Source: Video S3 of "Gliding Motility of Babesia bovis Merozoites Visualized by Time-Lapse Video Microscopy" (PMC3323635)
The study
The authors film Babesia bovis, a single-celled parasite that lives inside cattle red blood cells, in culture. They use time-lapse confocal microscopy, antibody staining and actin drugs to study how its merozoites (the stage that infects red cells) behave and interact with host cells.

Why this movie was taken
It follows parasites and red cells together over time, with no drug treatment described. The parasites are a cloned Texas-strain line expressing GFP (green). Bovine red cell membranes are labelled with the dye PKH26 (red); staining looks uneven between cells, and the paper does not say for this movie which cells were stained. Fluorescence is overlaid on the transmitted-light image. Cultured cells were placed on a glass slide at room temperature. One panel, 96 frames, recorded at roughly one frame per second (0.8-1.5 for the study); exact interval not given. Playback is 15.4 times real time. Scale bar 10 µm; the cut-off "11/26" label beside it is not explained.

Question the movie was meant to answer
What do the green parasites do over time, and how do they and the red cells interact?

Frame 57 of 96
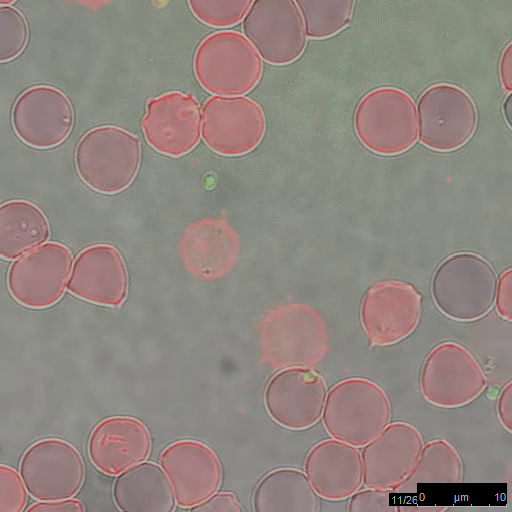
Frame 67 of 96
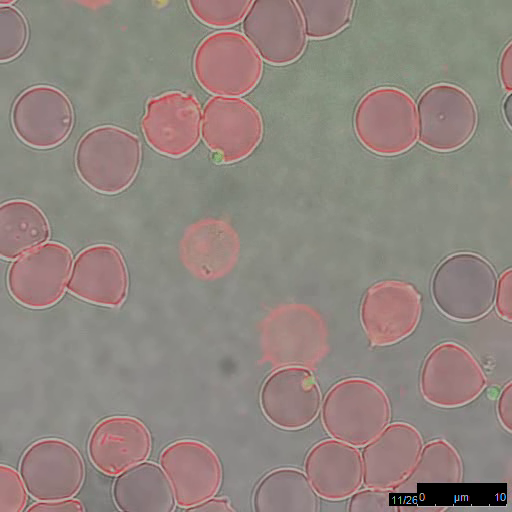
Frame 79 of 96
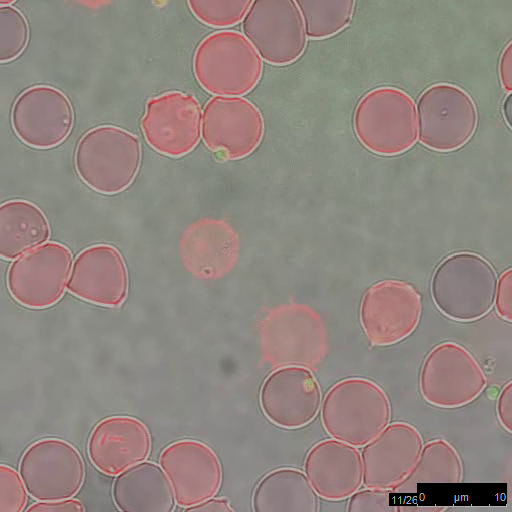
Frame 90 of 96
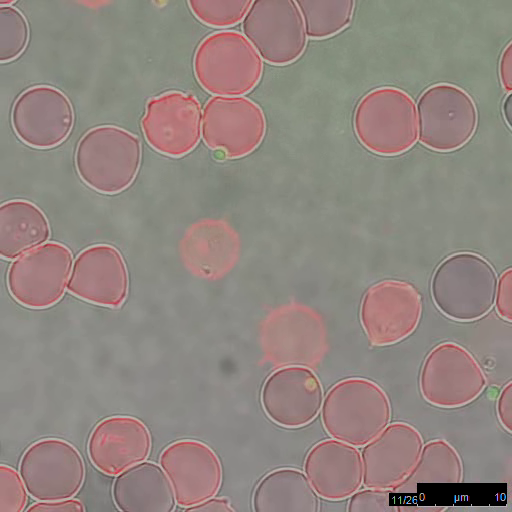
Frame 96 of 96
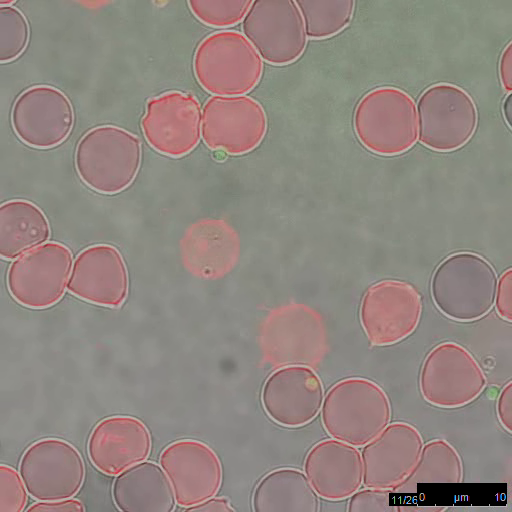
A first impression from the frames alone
PKH26 builds up around the sibling long after rapid inward movement ends. Frames: the sibling moves in within about two seconds and then barely moves, yet PKH26 overlap rises to about frame 84 while a rim forms outside it. Merozoites in the original host before lysis showed no such overlap. Knowledge: Babesia soon loses its vacuole, so mature and newly entered parasites should differ. Inference: host membrane lining a forming vacuole is likely, but lipid flow into the pocket, dye from the spiky ghost, haemoglobin exclusion or a focus shift may contribute. Sealing may be slower than entry.

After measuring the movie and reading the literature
Membrane dye rises over a newly entered parasite
After one Babesia parasite (1 of 1 followed) had entered a red blood cell, red membrane dye over it kept rising for about 20 frames, probably because the pocket of host membrane around it was closing and rounding, but a change of focus could look the same.

What is missing comes first. This is one entry (1 of 1), in one optical plane of a compressed merged video. No z-stack, separate red channel or quencher is available, so sealing of the vacuole was not tested. Neither other movie opened gives a usable repeat.

The sibling enters a weakly PKH26-stained red cell at about frames 53-57. Red over it then rises from 31 (frames 60-64) to 49 (frames 84-94), half-way at frame 72, while the host interior, ghost, neighbour and a stationary green parasite stay level and the attached second sibling falls. The rise survives a fixed measuring position and removal of the host edge. It is real.

It is not a simple build-up. Peak red nearby shows no trend, while the red-covered amount inside the host outline grows. Red lies on the inner face from frames 55-59, so the rim is not late. The images show a cup at frame 64, a notch at the host edge to about 68-76 and a filled disk from 84. My first measurement suggested that the inner end was complete and the outer end filled later. A fixed-position check did not support this: the inner side rose and fell, and the outer side had too few pixels clear of the host edge.

A claim of the first reader also fails. Both parasites in the old host carried red before lysis, 26-33 against 11-13 for the cell interior, so they are not a negative control.

Host membrane around the parasite is the likely source. The paper reads this very event as vacuole formation, and Fig. 4 shows yellow-green turning to orange. In Fig. 5, where only the new host was stained, the separate red channel shows a ring joined to the surface. But that ring is nearly complete by 30 s, which speaks against generally slow wrapping.

The cause of the late rise is open. Closure and rounding fit the lost notch. Focus or tilt fits the sibling's shrinking, dimming green and the slight sharpening of cell edges. I favour closure only modestly (0.5 against 0.35). Dye from the ghost and haemoglobin displacement fit less well but are not excluded.

PKH26-lined vacuoles at entry are known in B. divergens (11 invasions), and 3D membrane wrapping was quantified after entry in P. falciparum (12 invasions). What remains is a single 2D time course in B. bovis. Interest is low.

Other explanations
1. Focus, tilt or rotation of an already formed vacuole: about 0.35, not excluded. For: sibling green area fell about 72->44 px and green 43->35 while other parasites held; edge sharpness rose 6.1->7.7 in the host and 4.6->5.5 in the neighbour; Fig. 5 ring early. Against: notch loss and cup shape fit closure directly, and static regions keep steady red.
2. Spill from the adjacent host edge: about 0.05 for the core, but serious for the outer side. Against for the core: gap to edge stays 3.1-4.4 px after frame 60, correlation -0.30, and core rise survives a 4 px cut.
3. Ghost dye transfer: about 0.05. For: the sibling had just touched the ghost, which stays adjacent. Against: ghost red 34.3->34.6 and the cup faces away from it. Not excluded.
4. Haemoglobin displacement: under 0.05 alone. For: old-host red jumped 12.7->19.2 at lysis and intracellular parasites already show red. Against: displacement should be complete at entry.
5. Codec lag: under 0.05. Static blocks are frozen, but lysis shows in one frame and the parasite block updates every frame.

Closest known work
Nearest: PMC3323635 (source, opened): same event, same PV reading, no time course.
PMC6148197 (opened, passages): B. divergens, PKH26 red cells, 11 invasions; red PV membrane forms simultaneously with entry (34.3±12.9 s), parasite rounds immediately, cell recovers a few seconds later. Differs in species and reports no late rise.
PMC8206130 (opened, passages): P. falciparum, PKH26/Di-4 lattice light-sheet; parasite-associated host membrane quantified in 3D over 12 invasions, including the post-internalisation period and sealing. Same kind of measurement, much stronger; different genus.
PMC7723409 (opened, passages): P. falciparum SUB2; sealing and pinching off end invasion; no Babesia time course.
Left as new: only a 2D time course of red over 1 B. bovis parasite, continuing about 20 frames after entry.

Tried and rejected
A check used misplaced host/background disks; redone in a check. My own 'inner end first, outer end later' reading was tested with a fixed position and edge cuts and did not hold up, so it is withdrawn. Drift, host-edge spill, mirror regions, ghost loss and codec stepping were tested and do not account for the core rise. Focus or tilt could not be excluded. S5 could not be used as a replicate in the entry window. Fig. 4 time labels do not fit one simple frame interval, so frames are given.

